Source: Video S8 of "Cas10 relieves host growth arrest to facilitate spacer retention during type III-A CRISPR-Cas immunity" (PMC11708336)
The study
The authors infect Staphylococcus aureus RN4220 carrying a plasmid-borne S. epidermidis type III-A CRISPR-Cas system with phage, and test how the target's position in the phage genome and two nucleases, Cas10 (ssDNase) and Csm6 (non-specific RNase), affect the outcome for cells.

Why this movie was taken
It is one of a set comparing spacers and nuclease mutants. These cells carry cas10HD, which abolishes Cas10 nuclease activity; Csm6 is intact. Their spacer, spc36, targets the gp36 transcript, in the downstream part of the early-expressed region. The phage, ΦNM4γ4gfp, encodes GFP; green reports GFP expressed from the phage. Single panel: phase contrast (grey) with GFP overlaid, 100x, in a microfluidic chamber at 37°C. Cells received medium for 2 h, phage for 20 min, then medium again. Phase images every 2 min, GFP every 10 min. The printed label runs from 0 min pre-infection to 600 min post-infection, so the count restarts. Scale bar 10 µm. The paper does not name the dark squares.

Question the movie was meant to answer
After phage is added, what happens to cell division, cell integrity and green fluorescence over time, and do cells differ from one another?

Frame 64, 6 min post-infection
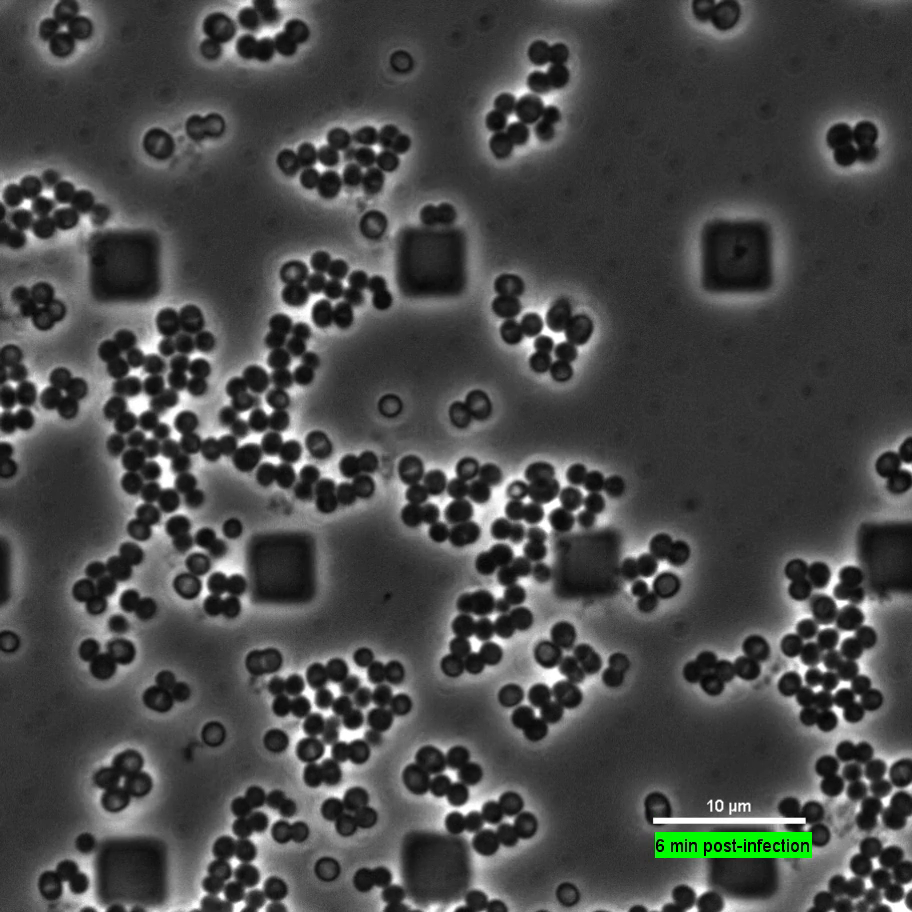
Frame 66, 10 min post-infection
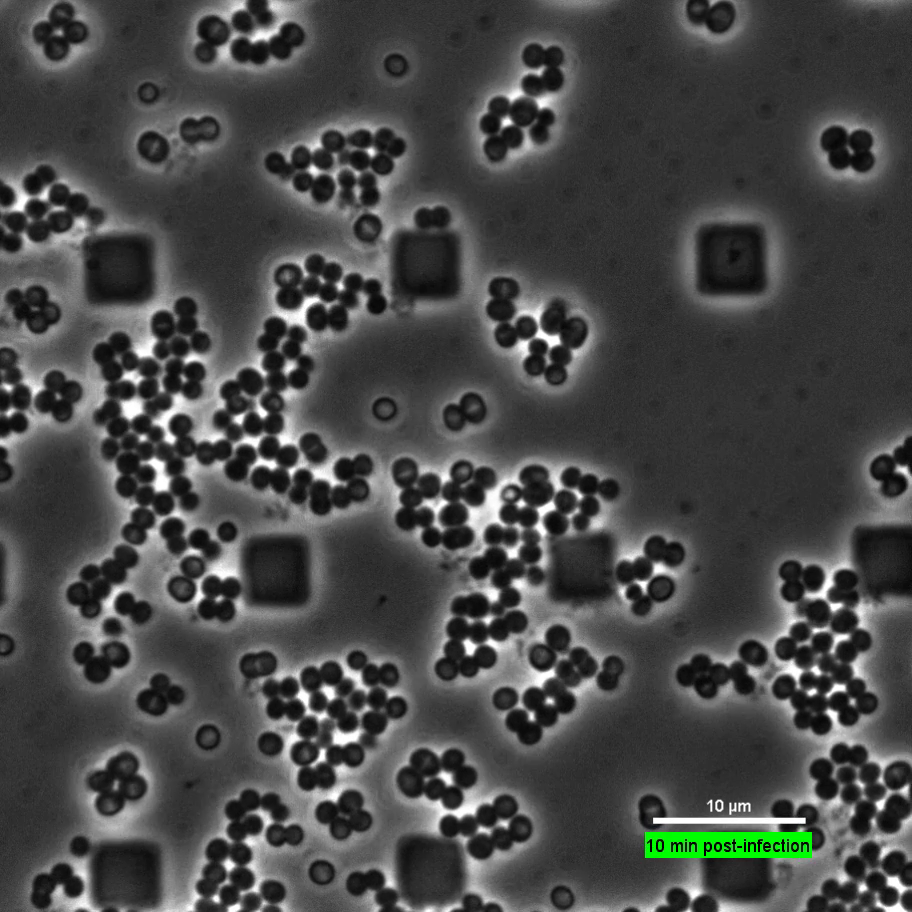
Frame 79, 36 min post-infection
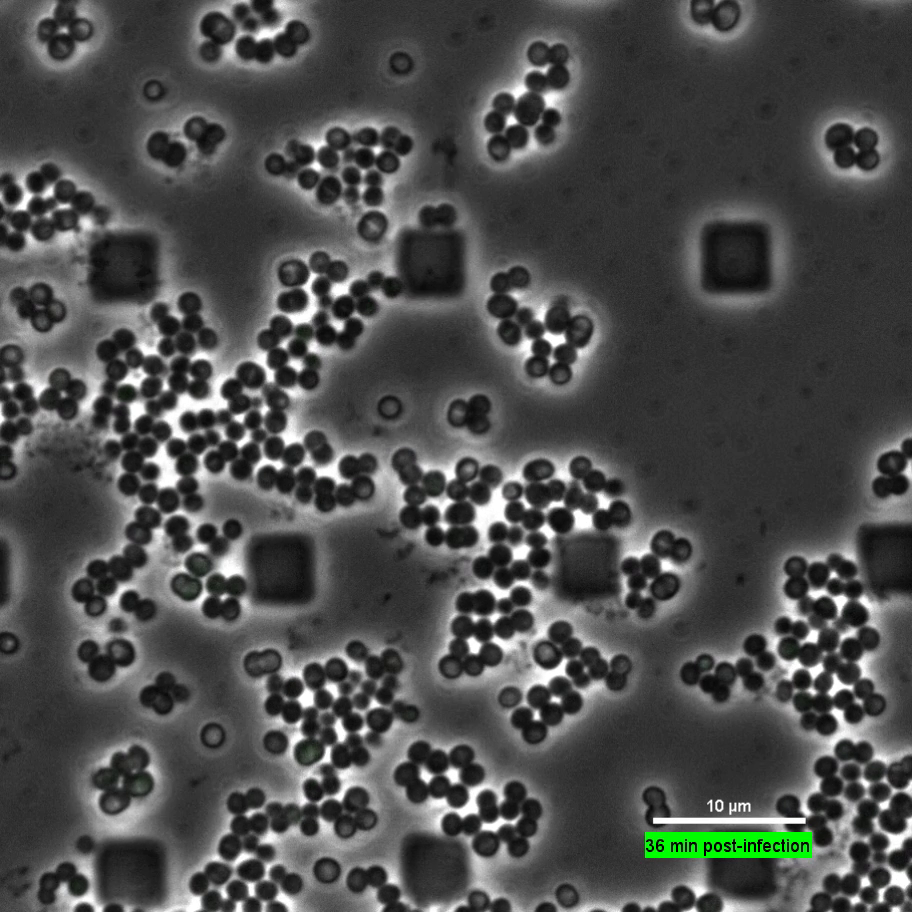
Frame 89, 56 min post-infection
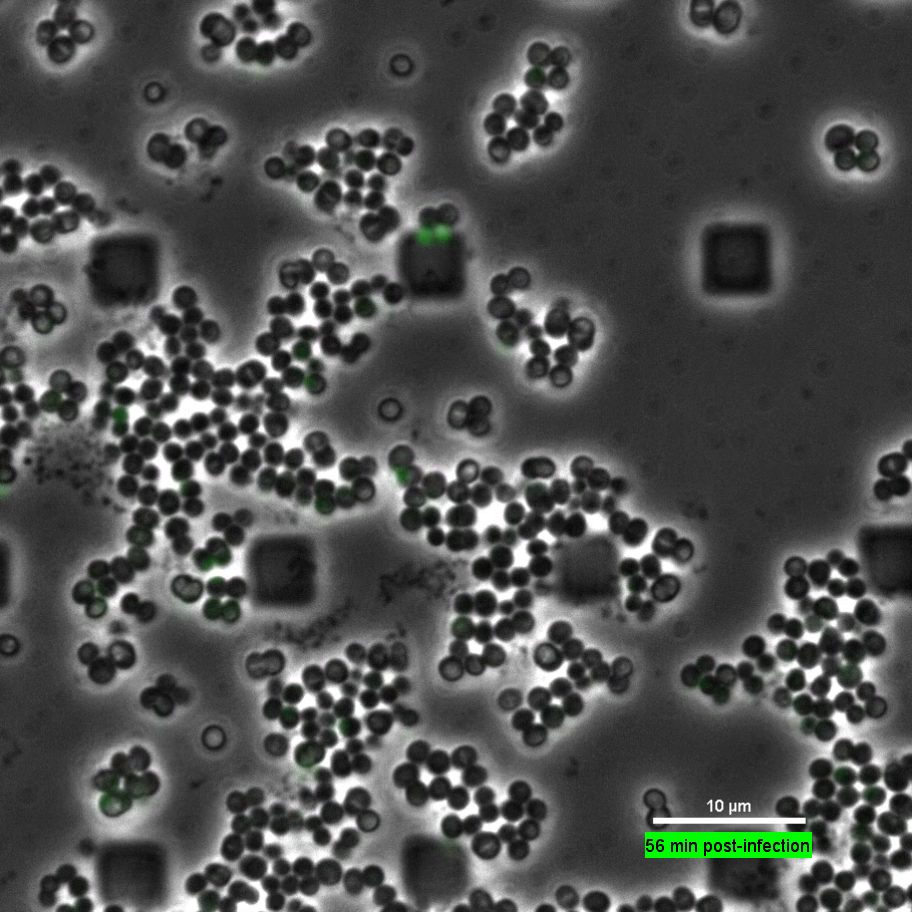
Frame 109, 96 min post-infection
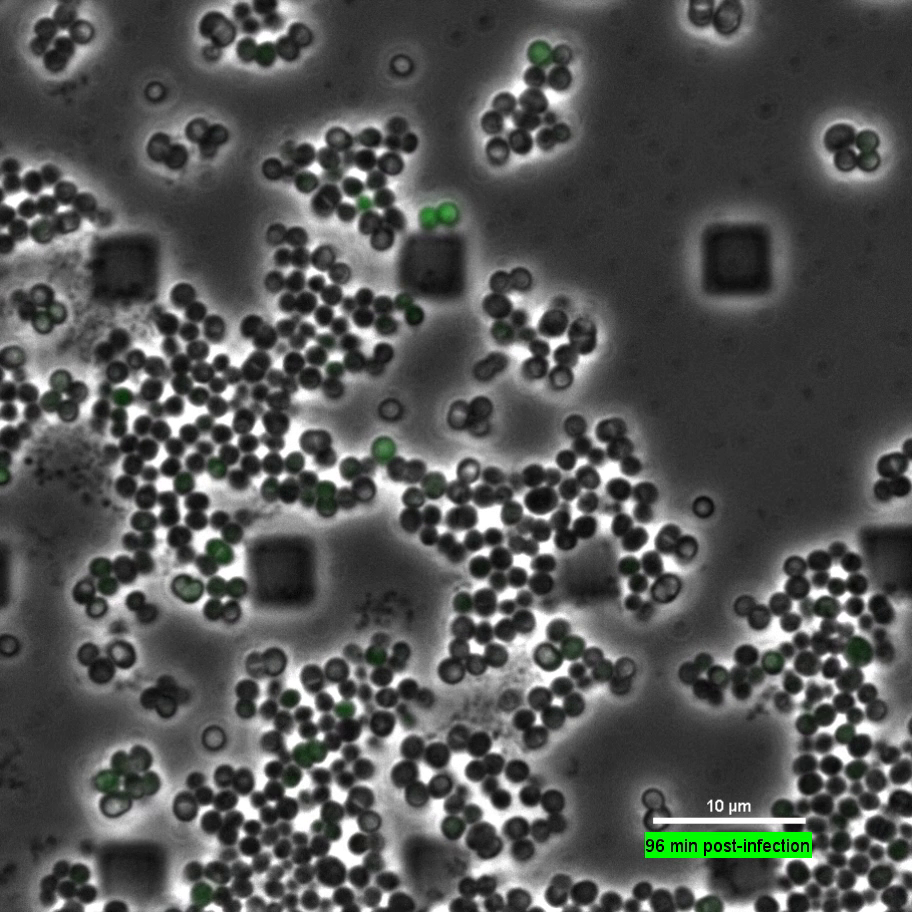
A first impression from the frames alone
The whole population stops dividing before GFP is visible, then most lineages restart after about an hour. Cell number still rises for roughly the first 12 min of phage exposure, then stays almost level until about 70-75 min, when large clusters that had stalled add cells again. GFP is first seen at 30 min and never in most of the paused cells. Established: target-bound Cas10-Csm makes cyclic oligoadenylates that activate Csm6. Inference: a Csm6 pulse ends once target RNA and activator are gone. The puzzle is how cells restart without Cas10's DNase. Phage DNA may be degraded by another nuclease, diluted or kept silent. Phage exposure or the medium change could also cause part of the pause.

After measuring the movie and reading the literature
Growth slows after phage, then some cells regrow
After phage is added, bacteria in this one movie divide about three times less often for roughly an hour and then slowly speed up; a minority never stop, most of those we could follow did not restart within two hours, and the source paper already reports the stall and the later regrowth.

What went against the finding comes first. It says the whole population stops and most lineages restart. Of 236 cells followed from 12 to 132 min, 39 divided during the supposed pause, and of the 197 that did not, only 32 divided in the next hour. The tracker is imperfect, losing 118 of 354 cells, but before phage it found divisions in 94 of 168 cells in an hour.

The slowdown itself is real. Counts rose 37% in the 48 min before phage and 7% between 8 and 56 min after it, with clear regrowth from about 90-100 min. Birth rates fell at least threefold, lowest at 42-72 min, without reaching zero. Zooms show small cells multiplying inside one cluster while neighbours at its margin swell and do not separate. Of 9 hand-picked clusters, 6 stayed arrested, 2 kept adding cells, and 1 paused and restarted. Green appears at about 32-36 min in a minority.

The other movies and figures limit the cause. Wild-type Cas10 cells with the same spacer also stall and regrow. Without Csm6, spc36 cells turn green and lyse (Fig 2D), and cells lacking both nucleases fail (Fig S3D). dcsm6 spc15 cells slow only briefly through the same switches, and mock cells keep growing, so handling does not account for an hour. The file listed as dcsm6 spc36 matches the spc47 row of Fig 2D, so I do not rely on it.

I favour mixed fates at about 60%: Csm6 arrests most cells, and the field refills from uninfected cells plus some that resume. Three measurements weaken this. Of 42 late dividers, 32 had been paused; green and non-green cells divided equally often (30% each); and outer and inner cells did not differ at 42-72 min. Whether any non-green cell was infected, and what became of phage DNA, is untested.

The paper already says these cells stopped growing, plots the stall and the refilled field (Fig 3B-D), and shows that under 25% of sorted cas10HD spc47 cells exit arrest, with single examples in WT spc47 (Fig S5J). Only a rough lineage count in one field is added. A phage-DNA label in sparse fields would decide whether the paused cells that restart had been infected.

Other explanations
1) Restart of paused, infected cells supplies most regrowth (about 25%). For: 32 of 42 late dividers had paused; tetrad C0. Against: only 32 of 197 paused cells restarted, 6 of 9 clusters did not; infection of those that did is unproven.
2) General slowing by phage exposure, lysate or the switch as main cause (about 10%). For: dcsm6 spc15 slows at 8-24 min. Against: it recovers within about 30 min; mock cells grow.
3) Counting artefact as main cause (about 5%). For: inner cells missed. Against: same counter follows dcsm6 spc15 growth, same tracker finds 94 of 168 pre-phage divisions.
4) Clearance of phage DNA by another nuclease: cannot be tested here.

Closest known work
PMC11708336 (source, opened) is nearest: same stall, Csm6 dependence, regrowth, and partial exit without Cas10 nuclease. Differs: exit was measured in sorted green spc47 cells. Left as new: only a rough lineage count for spc36/cas10HD in one field (32 of 197). PMC10888962 (its preprint, opened in part): same. Abstracts only, not opened: PMC7101355 and PMC10897365, Csm6 degrades its activator; PMC9762709, housekeeping nucleases help type III-A immunity; PMC6892833, type I-F population-level protection.

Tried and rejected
Three segmentations failed overlay checks; ring-template counting was kept (25, 28). Counts after about 200 min here and about 110 min in dcsm6 spc15 discarded for crowding and focus; one zero count in S7 (-112 min) discarded. Negative results: outer/inner rates equal at 42-72 min (34); GFP-positive and -negative cells divide equally often (39). Other window choices give the same picture: 26 of 179 paused cells restart by 162 min; 30 of 225 with 12-60 then 60-108 min (39). My first report used file 7 as a dcsm6 spc36 control; withdrawn after Fig 2D (41).

